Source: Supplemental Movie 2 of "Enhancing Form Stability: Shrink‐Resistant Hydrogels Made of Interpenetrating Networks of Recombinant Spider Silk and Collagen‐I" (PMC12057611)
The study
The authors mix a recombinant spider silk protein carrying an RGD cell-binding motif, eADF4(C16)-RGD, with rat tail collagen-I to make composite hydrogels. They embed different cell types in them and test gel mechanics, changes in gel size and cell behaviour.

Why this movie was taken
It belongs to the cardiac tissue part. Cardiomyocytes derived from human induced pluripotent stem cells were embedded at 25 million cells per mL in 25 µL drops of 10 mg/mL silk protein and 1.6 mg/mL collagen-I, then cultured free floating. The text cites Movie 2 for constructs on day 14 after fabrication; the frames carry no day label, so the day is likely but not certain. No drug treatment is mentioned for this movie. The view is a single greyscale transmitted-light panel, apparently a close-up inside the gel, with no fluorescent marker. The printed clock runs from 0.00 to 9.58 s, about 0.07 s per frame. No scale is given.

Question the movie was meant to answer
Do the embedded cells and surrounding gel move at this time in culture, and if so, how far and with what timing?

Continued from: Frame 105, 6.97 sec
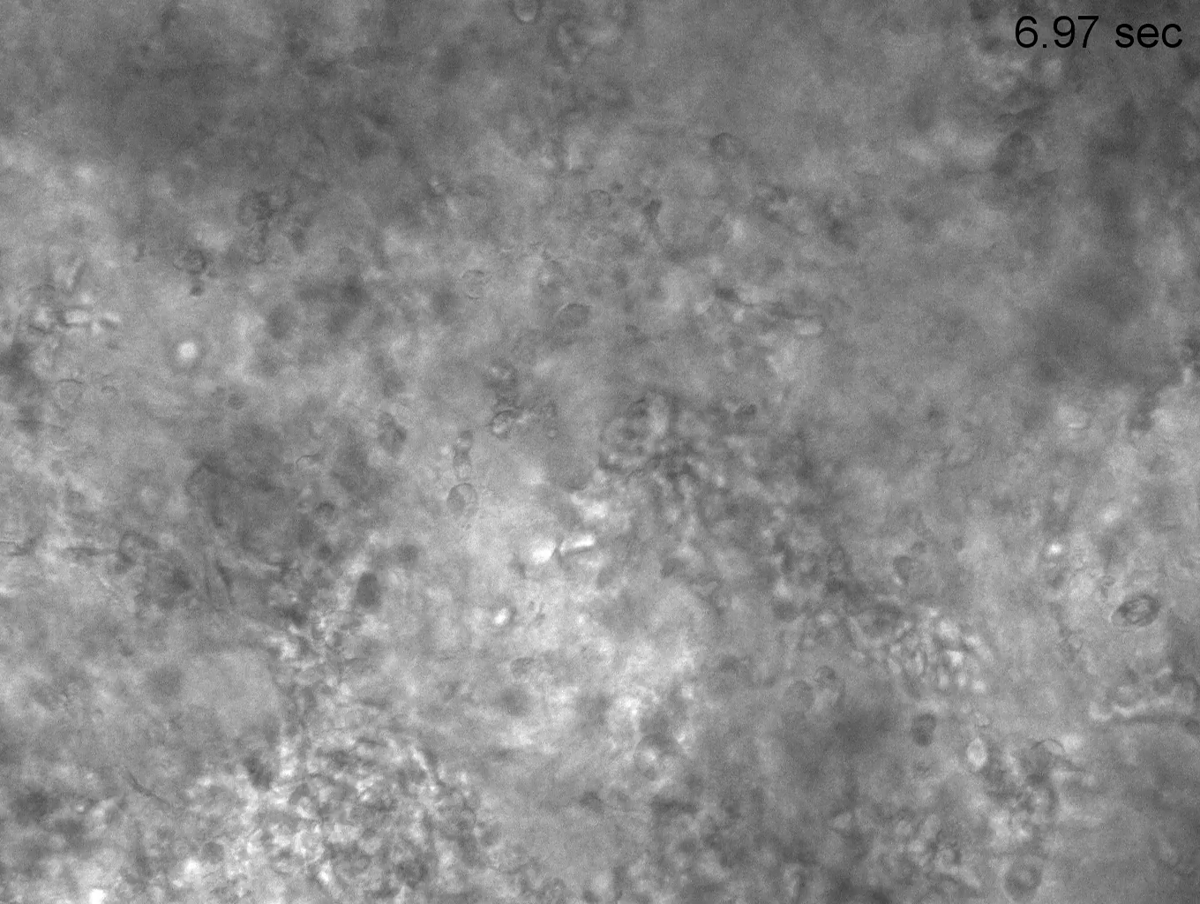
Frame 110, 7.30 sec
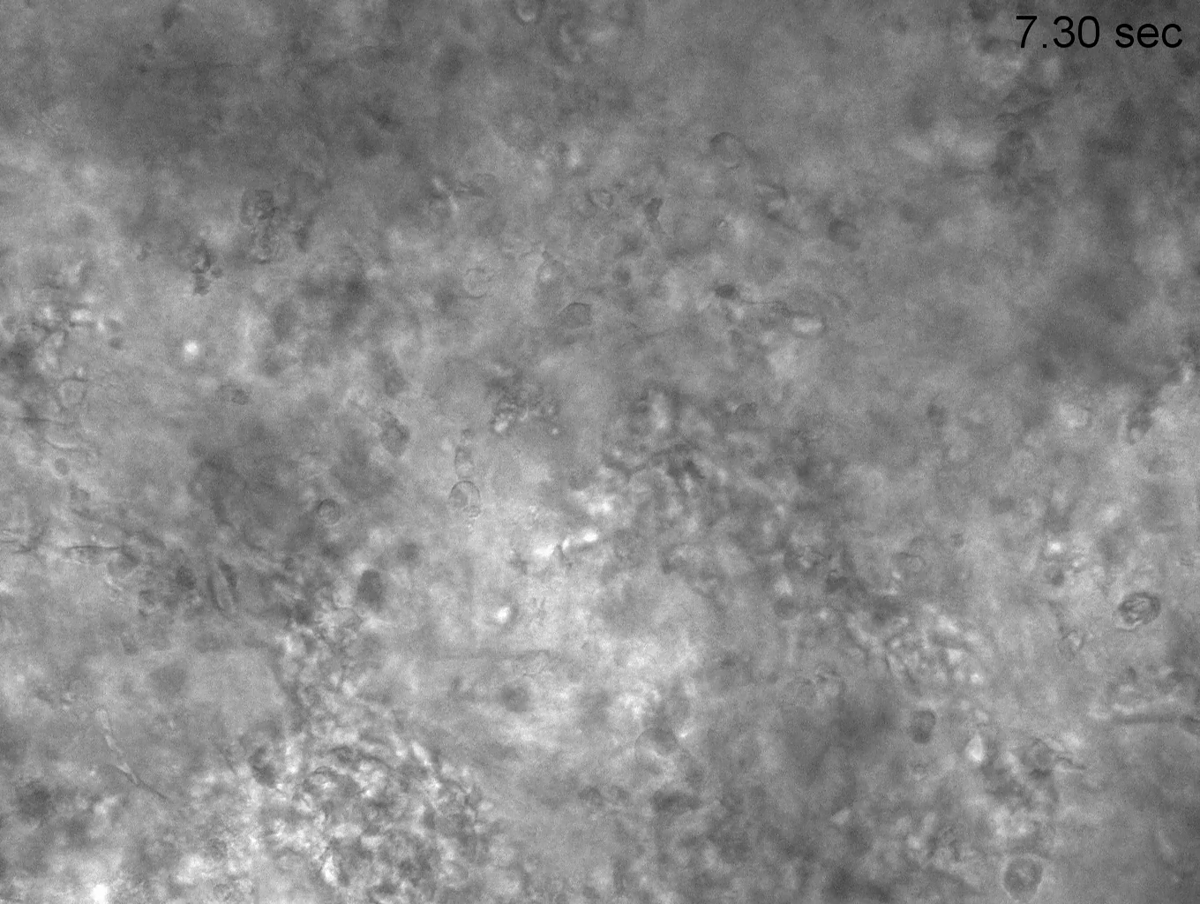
The third contraction has peaked, and relaxation has begun. Cells on the left and in the centre advance only about 4 to 6 pixels beyond their 6.97 s positions and nearly stall around 7.17 to 7.24 s. By 7.30 s they have slipped back about 3 pixels. Time to peak is again about 0.4 s, and the peak-to-peak interval is about 2.6 s against 2.3 s before, confirming the delayed beat.

The final advance is similar to the earlier ones, so the longer pause brought no clear gain in displacement. Probably, each action potential still releases a similar calcium load, though displacement in a viscous gel is only an indirect measure of force.

Several lower-right cells keep an upward gain of about 2 to 3 pixels as the sideways return starts, so the relaxation lag recurs. Depth remains displaced: the left fibre and spindle-shaped profile are sharp, while the faint oval below the bright streak emerges near peak and then fades. Crossbridges are probably starting to detach as calcium falls.

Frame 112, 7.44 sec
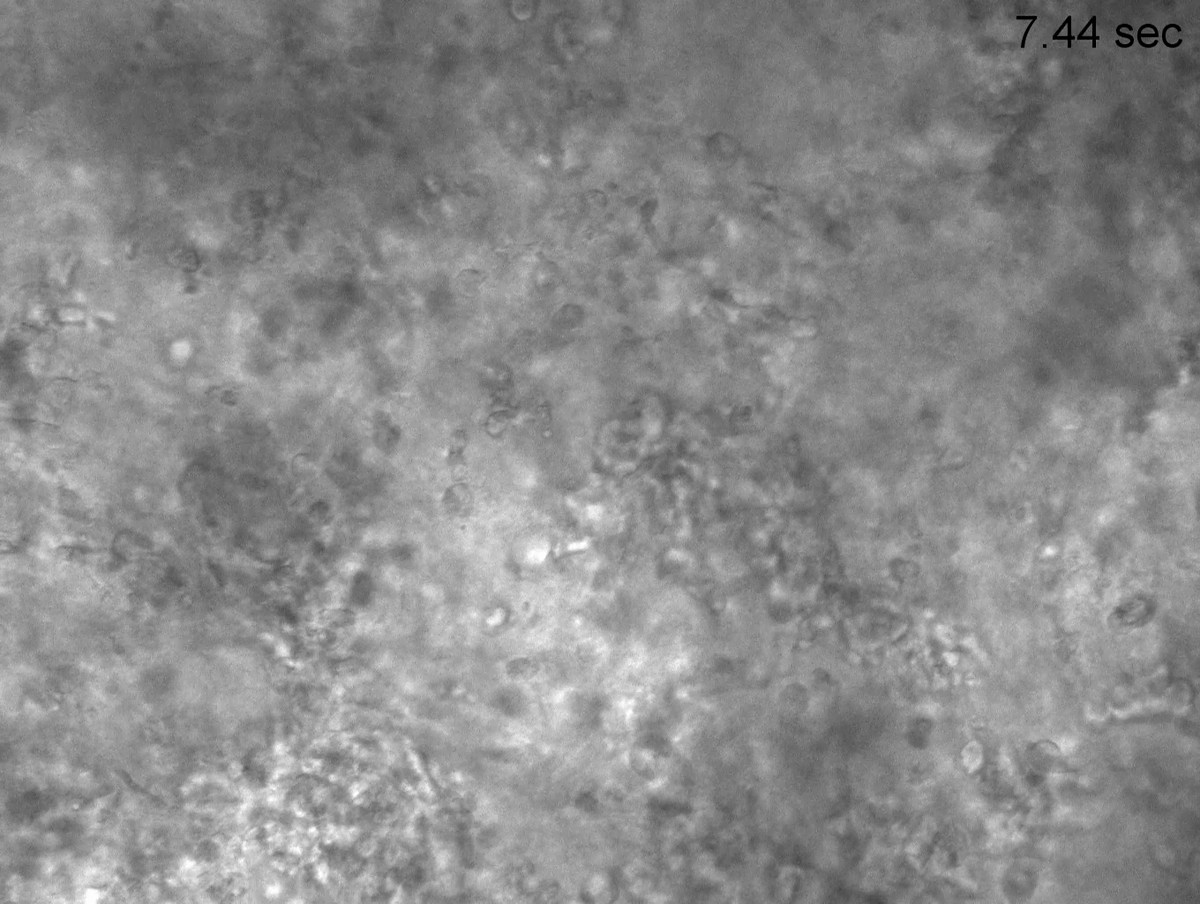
The third beat is in its fast relaxation phase, and the gel recoils much as it did after the first two. From 7.30 to 7.44 s, cells on the left slide back about 9 to 10 pixels, central ones 6 to 7 and the far-right cell about 4, close to the earlier values of 8, 5 to 7 and 3 to 5. The two steps are about equal, so recoil is not yet slowing.

Lower-right cells drop about 5 pixels, more in the second step, while the topmost rises about 2, so the converged tissue is spreading apart. Depth recovers alongside: the oval and rounded cells in the lower centre re-emerge, while the left fibre and spindle-shaped profile fade.

The longer pause therefore has not visibly altered relaxation either. Calcium removal and crossbridge detachment probably run at a similar pace each beat, helped by unchanged elastic recoil of the silk-collagen network. The irregularity seems confined to triggering, although gel recoil could mask small differences in cell relaxation.

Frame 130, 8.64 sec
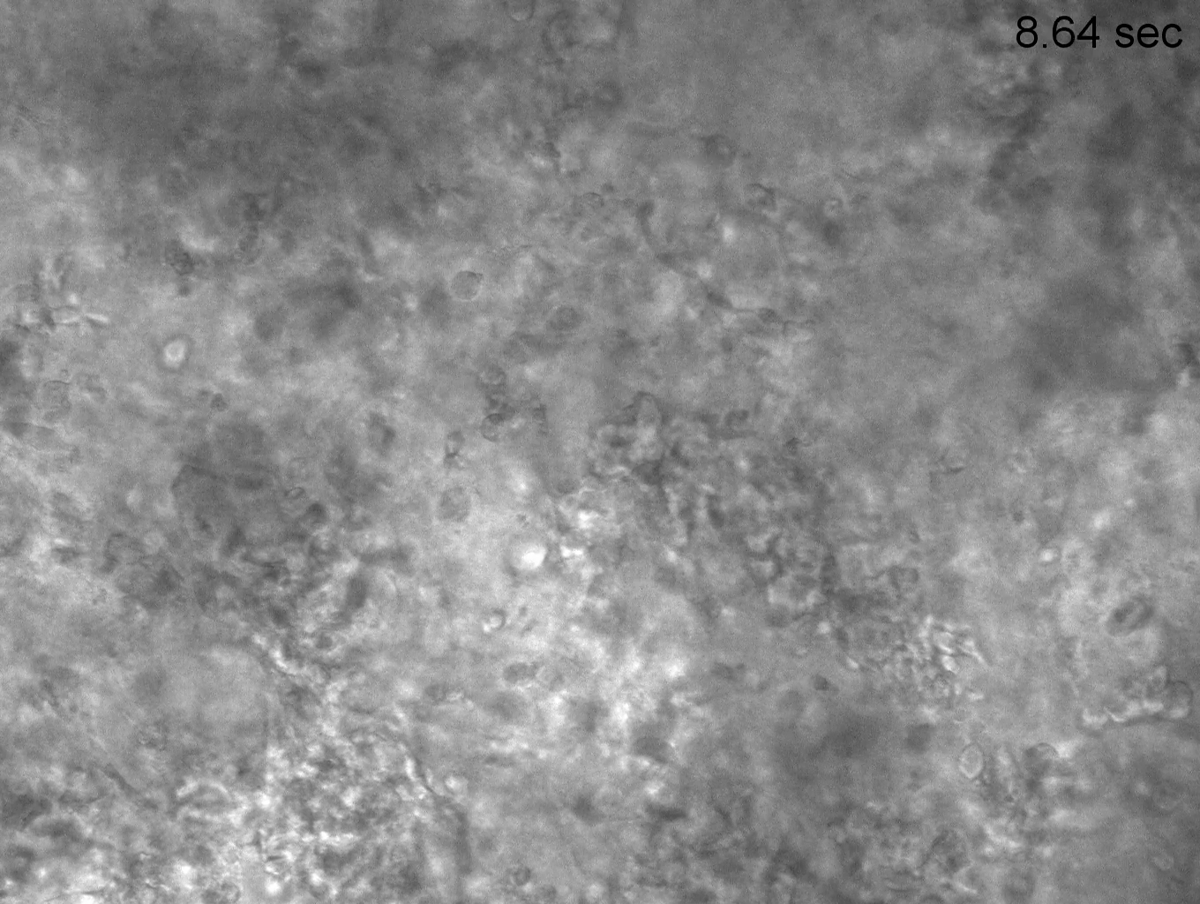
The gel has finished its third relaxation and is resting again, with no new stroke by 8.64 s. Cells on the left and in the centre creep about 4 to 7 pixels further along the return path, and right-side cells mainly settle downward by about 4 to 5, while the topmost stays put. Much of this occurs by 7.64 s, with little motion after about 7.8 to 8.0 s. The fibre beside the lower aggregate and the upper-centre rounded cell sharpen, while the far-right cell softens, so tissue depth follows the same recovery.

Visible motion again lasts about 1.1 to 1.3 s, so the delayed third beat was not noticeably prolonged. Active force has probably ended, while the cells restore calcium stores and drift toward threshold. The silk-collagen network still returns smoothly, giving no sign of attachments failing.

With onset intervals of 2.1 to 2.7 s so far, the next beat should start around 8.9 to 9.5 s, probably before recording ends.

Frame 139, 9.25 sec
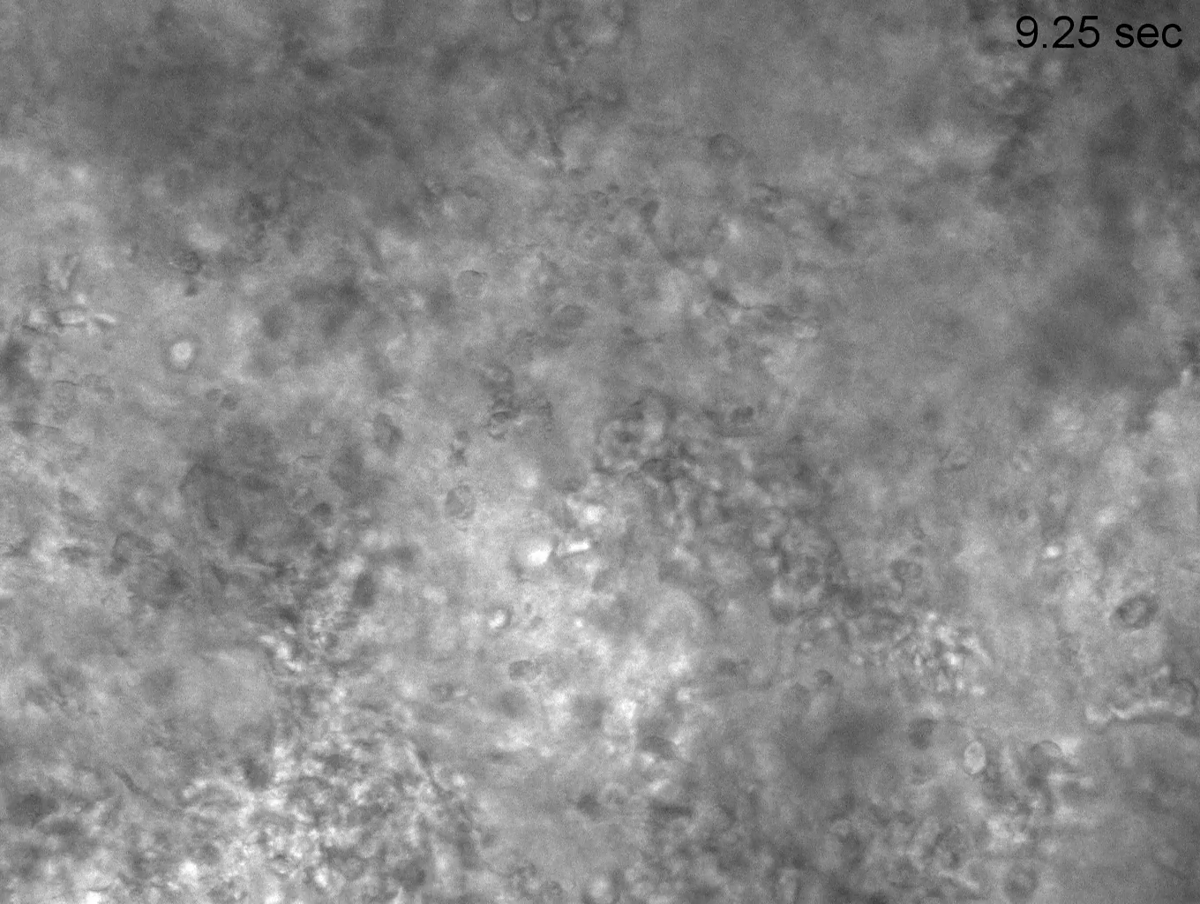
The cells have most likely started a fourth contraction, within the predicted window. Cells and matrix hold still through 9.04 s, and the first faint shift comes at 9.11 s. By 9.25 s left and central cells have moved about 0.3 to 0.6% of the view's width along the contraction path, the far-right ones only about 0.1 to 0.3%. Lower-right cells rise while the uppermost barely change height, so the tissue is starting to converge. Depth follows the earlier onsets: the fibre beside the lower aggregate fades, the far-right rounded cell sharpens and the bright streak appears longer.

This onset interval is about 2.3 to 2.4 s, roughly 25 to 26 beats per minute, after about 2.3 and 2.5 to 2.6 s. The delayed third beat was therefore not the start of steady slowing; the pacemaker trigger probably varies modestly from beat to beat. The stroke starts with the same unequal pull as the earlier ones, so calcium release probably recruits similar force through the same attachments. The peak should come near 9.5 s.

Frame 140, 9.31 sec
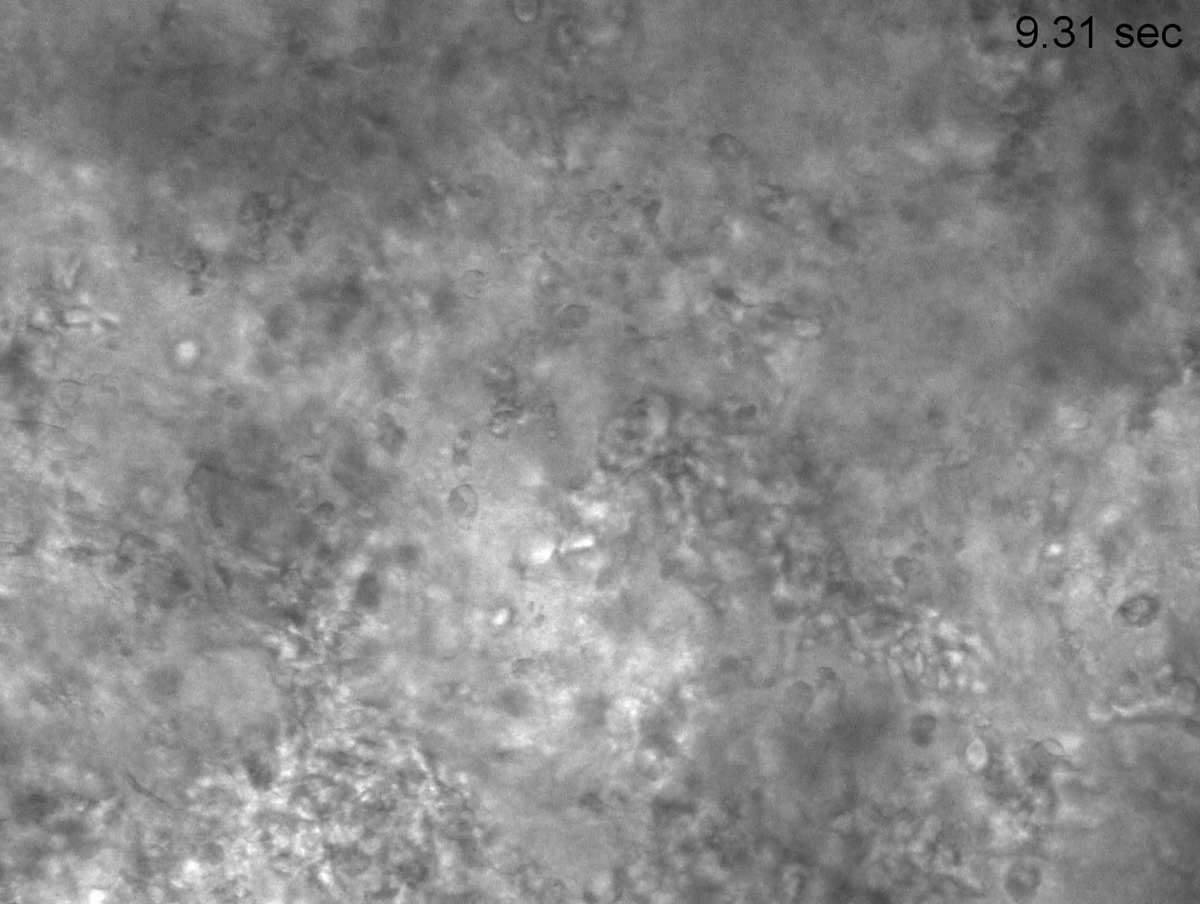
The fourth contraction is confirmed and still building. In this single 0.06 s step, cells on the left move about 4 pixels further along the contraction path, central ones about 3, and upper and far-right ones about 2 to 3. Several lower-centre and right-side cells rise about 2 to 4 while an upper cell dips by about 1, so the tissue keeps converging. The pace matches the third beat's 7 to 8 pixels on the left in twice the time, with no clear slowing, so the peak has not been reached.

Depth also follows the earlier strokes: the small rounded profiles above a central cell emerge again, the far-right cell stays sharp, and the lower-centre oval fades.

Sarcomeres are probably still shortening under raised calcium, pulling passive cells through the same silk-collagen attachments. Despite uneven intervals, the early stroke is similar in each beat, which again points to variation in triggering more than in contractile strength.

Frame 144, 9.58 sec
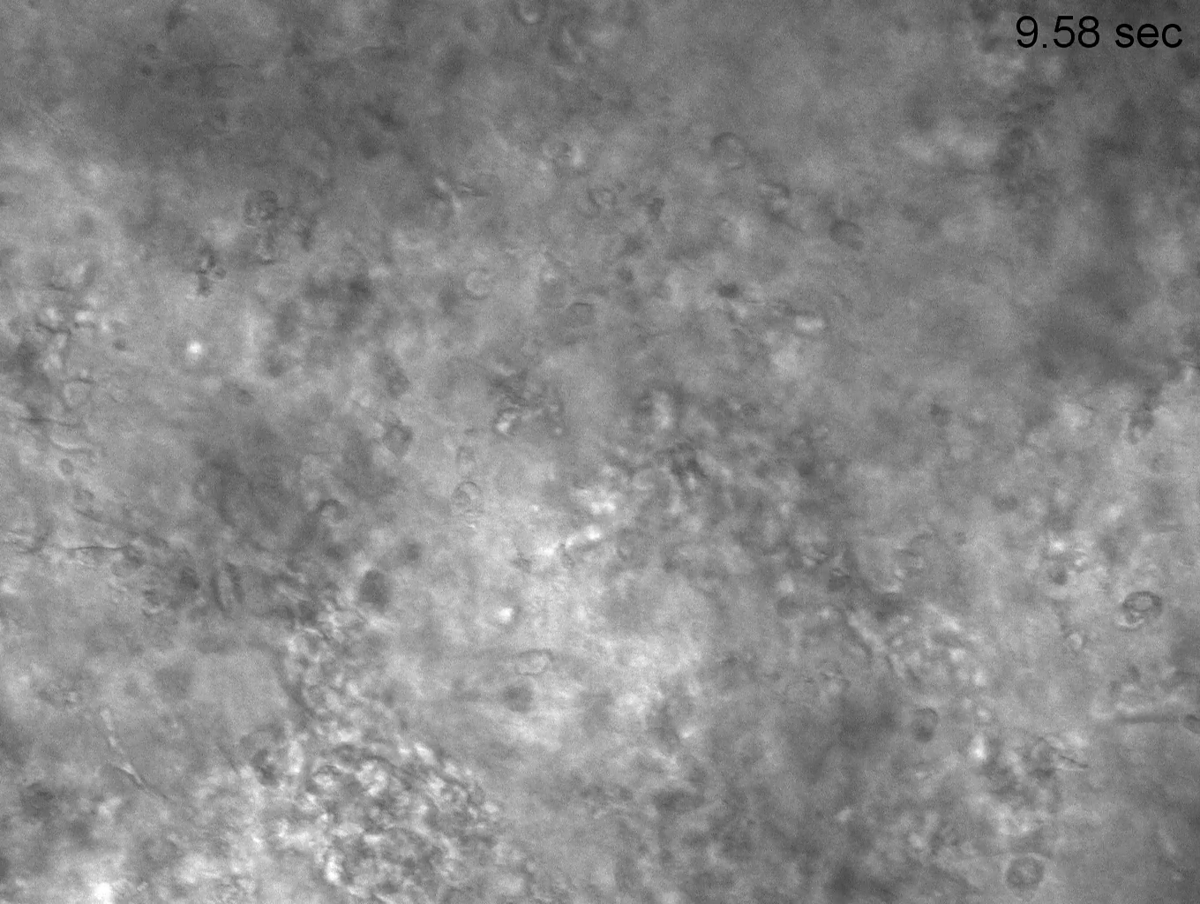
The fourth contraction has reached its peak, and the recording ends before relaxation is established. Beyond their 9.31 s positions, cells on the left advance about 0.6 to 0.8% of the view's width, central ones about 0.4% and far-right ones about 0.1 to 0.3%. They slow from 9.45 s and peak near 9.51 s. Any slip back by 9.58 s is slight and clearest away from the left. Right-side and lower cells keep rising while the uppermost mostly barely change height, so the tissue is converged, by about 1% along each axis. The left fibre and spindle-shaped profile sharpen and the oval below the streak emerges, repeating the peak-phase depth change.

Sarcomere force is probably now balanced by elastic and viscous resistance in the silk-collagen network. The peak came near 9.5 s as predicted, making peak-to-peak intervals about 2.3, 2.6 and 2.3 s, or roughly 25 beats per minute. Average displacement at the four peaks agrees within about 4%: variable triggering, with stable contraction. Without a scale, force or electrical signal, true distance, strength and the pacing site remain unknown.

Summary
Human iPSC-derived cardiomyocytes make this silk-collagen gel beat, and it keeps returning to a similar rest position. Presumably, each action potential raises cytosolic calcium, sarcomeres shorten, and adhesions pass the force to the matrix; calcium removal and elastic recoil then restore shape. None of these molecular steps is visible here.

The recording opens in the fast part of a relaxation, whose slow tail is over by about 0.6 s. Four contractions follow, starting near 1.9, 4.2, 6.8 and 9.1 s and peaking near 2.3, 4.6, 7.2 and 9.5 s. Each takes about 0.4 s to peak, within the range reported for single iPSC-derived cardiomyocytes [PMC3984432]. The three complete beats recoil quickly, then settle slowly, so visible motion lasts about 1.1 to 1.3 s before a quiet pause. The fourth is cut off near its peak at 9.58 s.

Cells and matrix move together, converging during contraction and spreading during relaxation. Rounded cells look carried along. Average displacement at the four peaks agrees within about 4% while the pauses vary.

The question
Yes: embedded cells and surrounding gel move rhythmically. Timing is answered clearly, distance only partly. Rest at 1.41 s, contraction from 1.94 s to about 2.35 s, recoil at 2.48 to 2.61 s and rest at 3.82 s show one full cycle. Frames at 4.22 to 6.10 s and 6.83 to 8.64 s repeat it, and those at 9.25 to 9.58 s show a fourth stroke. Peaks are about 2.3, 2.6 and 2.3 s apart, roughly 25 beats per minute. At each peak tissue is displaced by about 0.5 to 2.2% of the view's width, most on the left and least at far right, and drawn together by about 1.2% across the view and 1.0% along its other axis. Without a scale, real distance is unknown, and the culture day is not labelled.

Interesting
First, the interval before the third beat is about 0.3 s longer than the one before it, yet stroke and recoil look unchanged. Matching the opening frame to a later relaxation gives about 2.5 s for the interval before the first full beat, so the intervals run roughly 2.5, 2.3, 2.6 and 2.3 s: the second beat may be early as much as the third is late. Triggering may vary while contractility stays stable. Confidence is high for the variation, low for its cause, with so few intervals. Longer recordings with voltage and calcium dyes, plus electrical pacing, would test this.

Second, convergence outlasts the start of sideways recoil by about one frame, up to 0.07 s, in the three complete beats, and the right side turns back about 0.03 to 0.05 s before the left. Regions may relax at slightly different times, or the gel may recoil viscoelastically. Confidence in the lag is moderate because it is near the frame interval and depth motion could contribute. Faster three-dimensional bead tracking with calcium imaging, and passive stretching of gels with myosin blocked by blebbistatin, would separate these.

Third, displacement grows with distance from a point beyond the upper right of the view, and the pattern repeats almost exactly in every beat. A simple outside pull would stretch the field, so the tissue here is probably being shortened throughout, with the view lying to one side of the contraction's centre. Rounded cells nevertheless show no clear shortening of their own. Confidence is moderate for the converging pattern, low for which cells generate force. Viability dye, sarcomere staining and wide-field calcium imaging of the whole drop would show whether rounded cells are dead, immature, poorly attached or electrically silent.

